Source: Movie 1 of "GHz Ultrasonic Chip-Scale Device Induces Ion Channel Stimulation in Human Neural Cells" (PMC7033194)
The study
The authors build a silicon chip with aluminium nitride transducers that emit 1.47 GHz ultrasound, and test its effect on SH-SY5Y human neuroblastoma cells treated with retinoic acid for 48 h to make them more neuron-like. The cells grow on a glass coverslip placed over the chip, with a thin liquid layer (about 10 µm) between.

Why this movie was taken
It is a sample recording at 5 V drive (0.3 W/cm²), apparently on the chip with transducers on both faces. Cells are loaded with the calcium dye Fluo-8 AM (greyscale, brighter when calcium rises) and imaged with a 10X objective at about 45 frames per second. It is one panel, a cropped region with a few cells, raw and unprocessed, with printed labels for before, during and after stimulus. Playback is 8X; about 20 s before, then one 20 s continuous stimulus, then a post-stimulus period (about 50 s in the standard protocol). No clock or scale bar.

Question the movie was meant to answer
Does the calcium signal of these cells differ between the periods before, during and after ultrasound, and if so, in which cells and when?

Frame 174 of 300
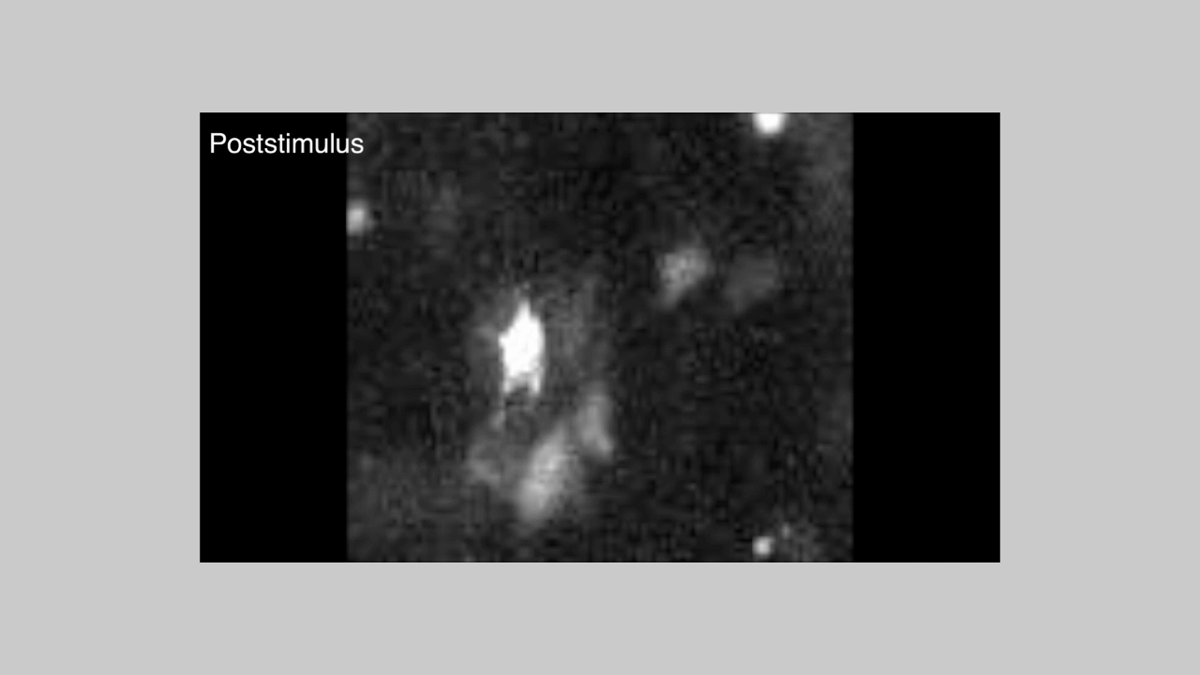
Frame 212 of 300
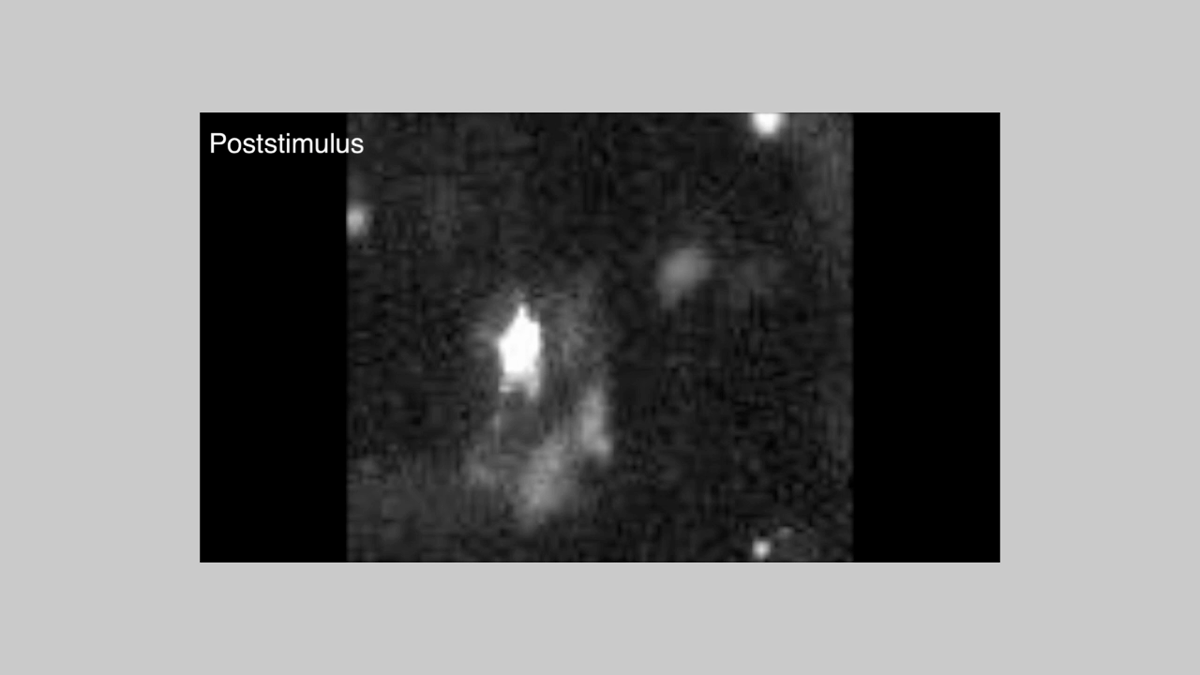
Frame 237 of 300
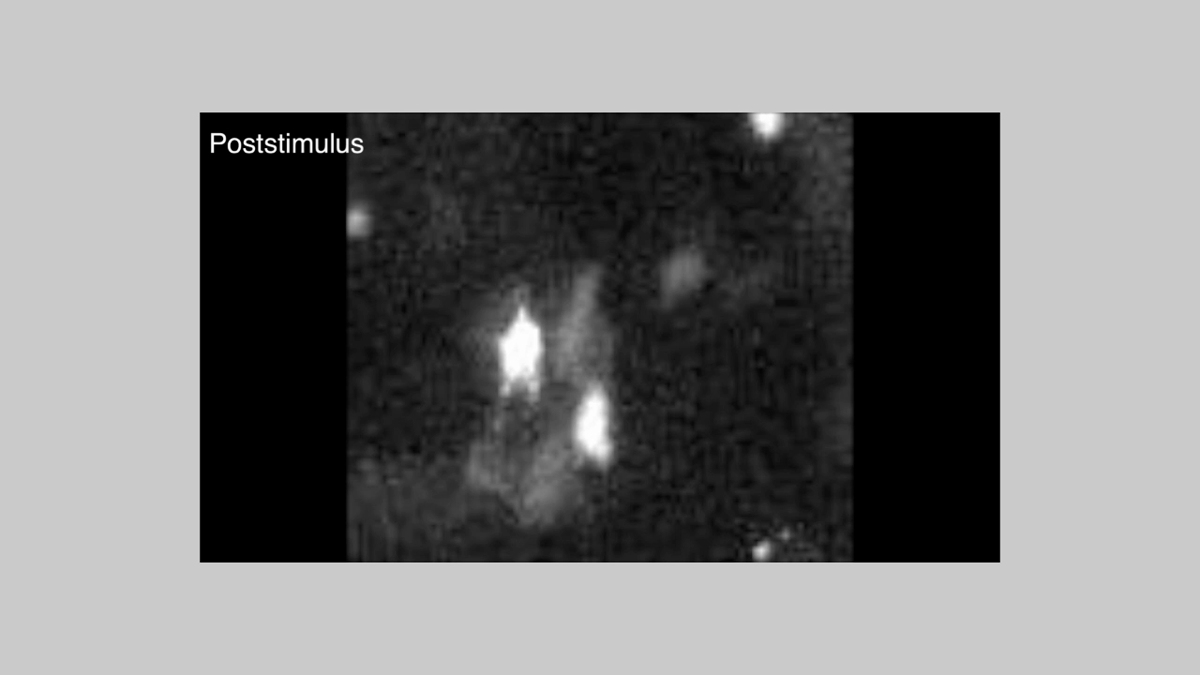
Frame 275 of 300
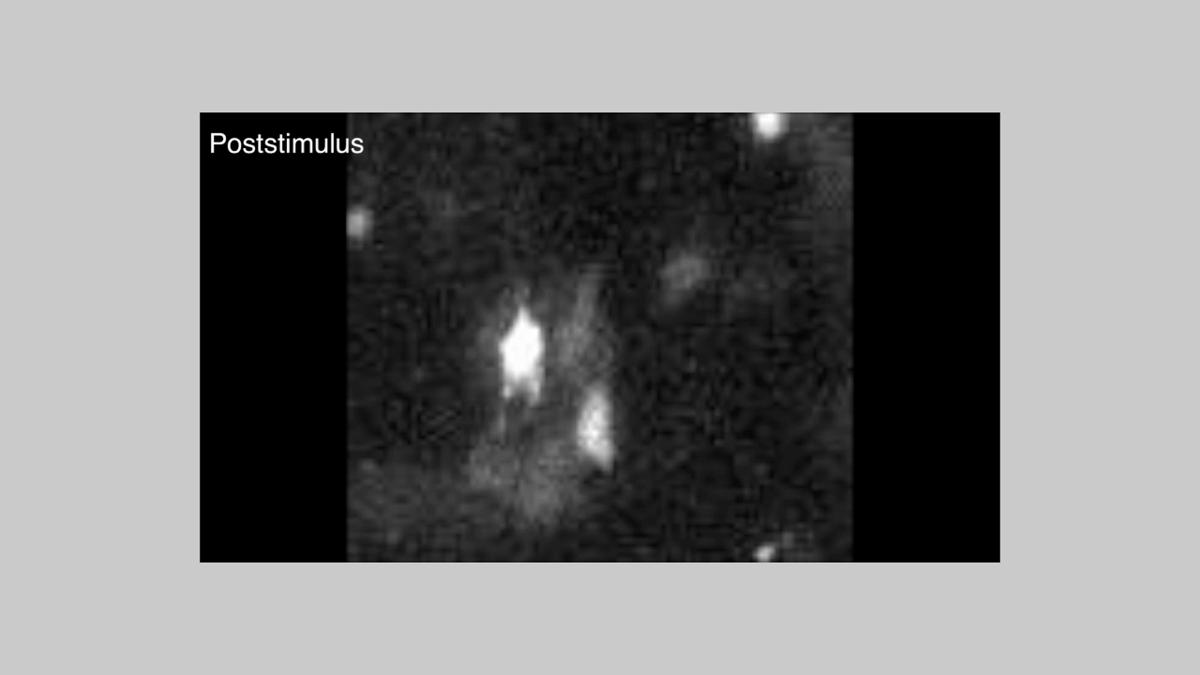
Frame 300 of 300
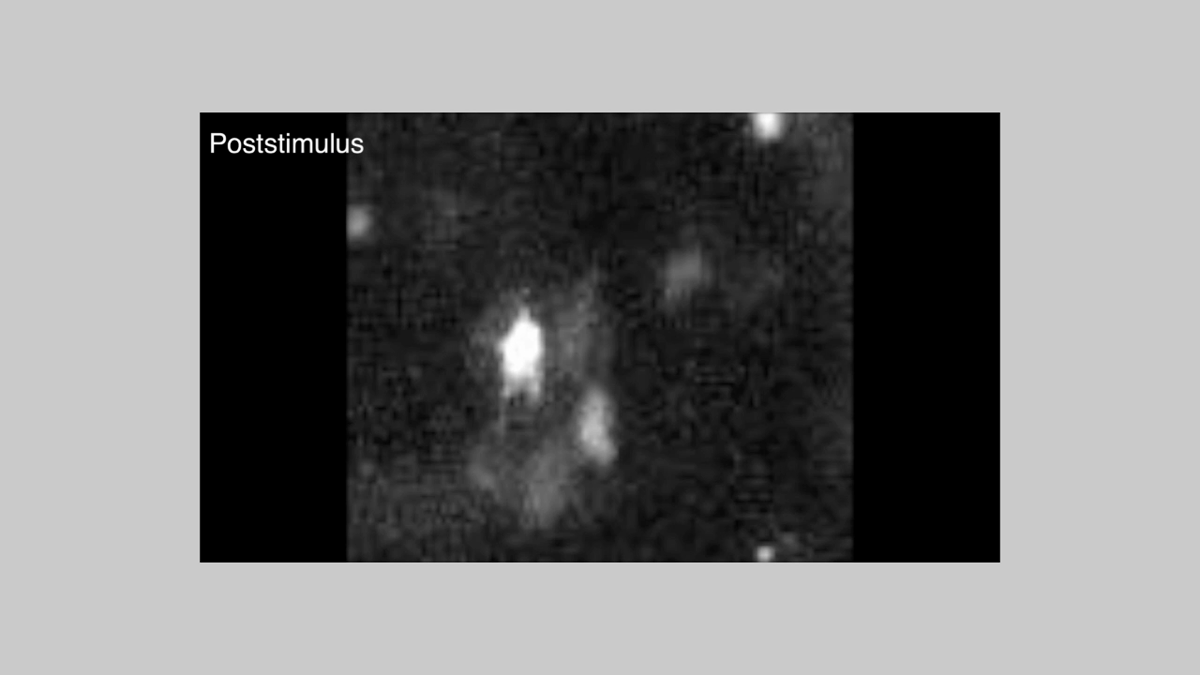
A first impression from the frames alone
The strongest rise comes very late and spreads as an ordered local wave along a spindle-shaped structure. The frames show the compact cell brightening steeply between 214 and 231 until it clips. The elongated structure then appears as a tapered spindle, clear at 237-248, after the compact cell. Its near end leads and its far tip follows by about 3 s according to the notes. The structure is only a faint diffuse patch beforehand. This is the largest event in the field, yet it comes about 40 s after marker onset. It could be one bipolar cell whose soma wave enters a long process, or a coupled neighbour. The choice is inference. A late, regenerative event fits store-based calcium-induced release or spontaneous activity better than direct channel gating.

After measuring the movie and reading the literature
Late calcium rise in two touching bodies, staggered
Long after ultrasound began, one small cell brightened strongly and a spindle-shaped structure touching it followed about two and a half seconds later, but this was seen once, most of the spindle lit up almost together, and chance could explain the timing.

What decides cause was not available: no blockers, stain, unstimulated recording or repeat of this field. What follows rests on one pair.

The compact cell brightens late, and the spindle above it follows. The compact cell leaves its trend near frame 213, reaches half-rise at 224-226 and peaks at 241; the spindle tip reaches half-rise at 235 and peaks at 247. At about 0.27 s per frame, the lag is about 2.5 s, and the first rise is about 40 s after the marker appears. Unclipped pixels give the same timing, half-rise 225.4. Three of seven measured bodies rise and four do not.

Scattered light cannot make the spindle: glow falls to a few counts within 25-30 pixels, whereas the spindle gains 40-60 counts up to 100 pixels away and peaks later. It does inflate the apparent wave. Raw half-rise times span 2-4 frames along the axis. A free glow term removes this; subtracting only measured glow leaves about two frames at the near end and about one in the middle. So most of the spindle rises together, with a short near-end lead that counts against my reading, as does a faint early limb beside it.

A timing step, an amplitude dip and a separate baseline body favour two touching cells over one cell with a process, about 65% to 25%. Whether one recruited the other is open. Two random events in 200 frames would fall this close in about 9% of cases, and any two of three in about 25%. The flattened neighbour rose about 24 s earlier, so there is no continuous front. The compact cell's slow creep was already present before the stimulus and bends at frame 112-132, so it is not locked to ultrasound.

Late rises also appear in both other movies without blocker, and not with gentamicin, one small field each. The paper plots late transients, tests activation at 70 s, and suggests spread to connected neurons without measuring it. Its marker lasts 25 frames here and 49 in two other movies, so exact stimulus timing is unreliable. Lateness does not favour stores over channels.

Delayed ultrasound responses and ATP-dependent intercellular waves are known in PC-3 cells. What is left is one measured lag in one pair: a new case of a known kind, of low interest.

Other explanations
(1) One bipolar cell, soma wave into a process: about 25%. For: near-end lead and early limb. Against: step, dip, own baseline body, mostly simultaneous spindle.
(2) Chance timing of two cells, a sub-case of the best account: by arithmetic, if each of two cells fires once at a uniform random time in the 200 post-marker frames, a lag of 9 frames or less occurs in about 9% of cases; for any of three responders about 25%. So coincidence is not excluded. The uniform rate is an assumption, and late clustering in Figs 6 and 9 would raise it.
(3) Neighbour recruitment, the other sub-case: contact and short lag favour it; 1 event, and the flattened cell rose about 89 frames (about 24 s) before the compact cell, so there is no continuous front across the three.
(4) Scattered light for the whole spindle: excluded. Glow is about 6 counts or less beyond 25-30 px, while the spindle gains 40-60 counts up to 100 px away and peaks later. It contaminates the base.
(5) Drift or focus: drift below 1 px during frames 214-248; 4 of 7 bodies do not rise. Unlikely.
(6) Store release, direct channel gating or spontaneous activity: untested. Lateness does not decide, because early influx can trigger late release.

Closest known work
Nearest outside paper, opened: PMC7325310 (focused ultrasound, PC-3 cancer cells): ER calcium release and an intercellular wave blocked by apyrase, suramin and PPADS; transients delayed about 20-30 s when PANX1 or IP3 receptors are inhibited. Same: delayed and spreading ultrasound responses. Differs: cell type, frequency, many cells, drug tests. Source, opened: PMC7033194 plots the late transients and proposes, without measuring, spread to connected neurons. Opened: PMC8789820, cortical neurons respond in about 200 ms by calcium entry and channel amplification, much faster. Abstract only: PMC7290496 (slow ultrasound-induced oscillations in a beta-cell line), PMC5640625 (astrocyte waves through gap junctions and ATP). Left as new: only the measured 2.5 s lag in one pair.

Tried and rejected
Withdrawn: that the compact cell's slow creep starts at the marker. A two-line fit puts the bend at frame 112 (raw) or 132 (background-subtracted), and the background-subtracted signal already climbed before the stimulus (0.11 counts per frame, against 0.17 afterwards), so the creep is not stimulus-locked. Rejected: scatter as the whole explanation, drift, repeated frames, clipping as the source of the lag, one continuous front through flattened cell, compact cell and spindle. Narrowed: a 3 s wave along the spindle becomes 0-2 frames at the near end. No speed in micrometres per second, as there is no scale bar. Matching the Fig 5 example cell to this field by eye was not settled.

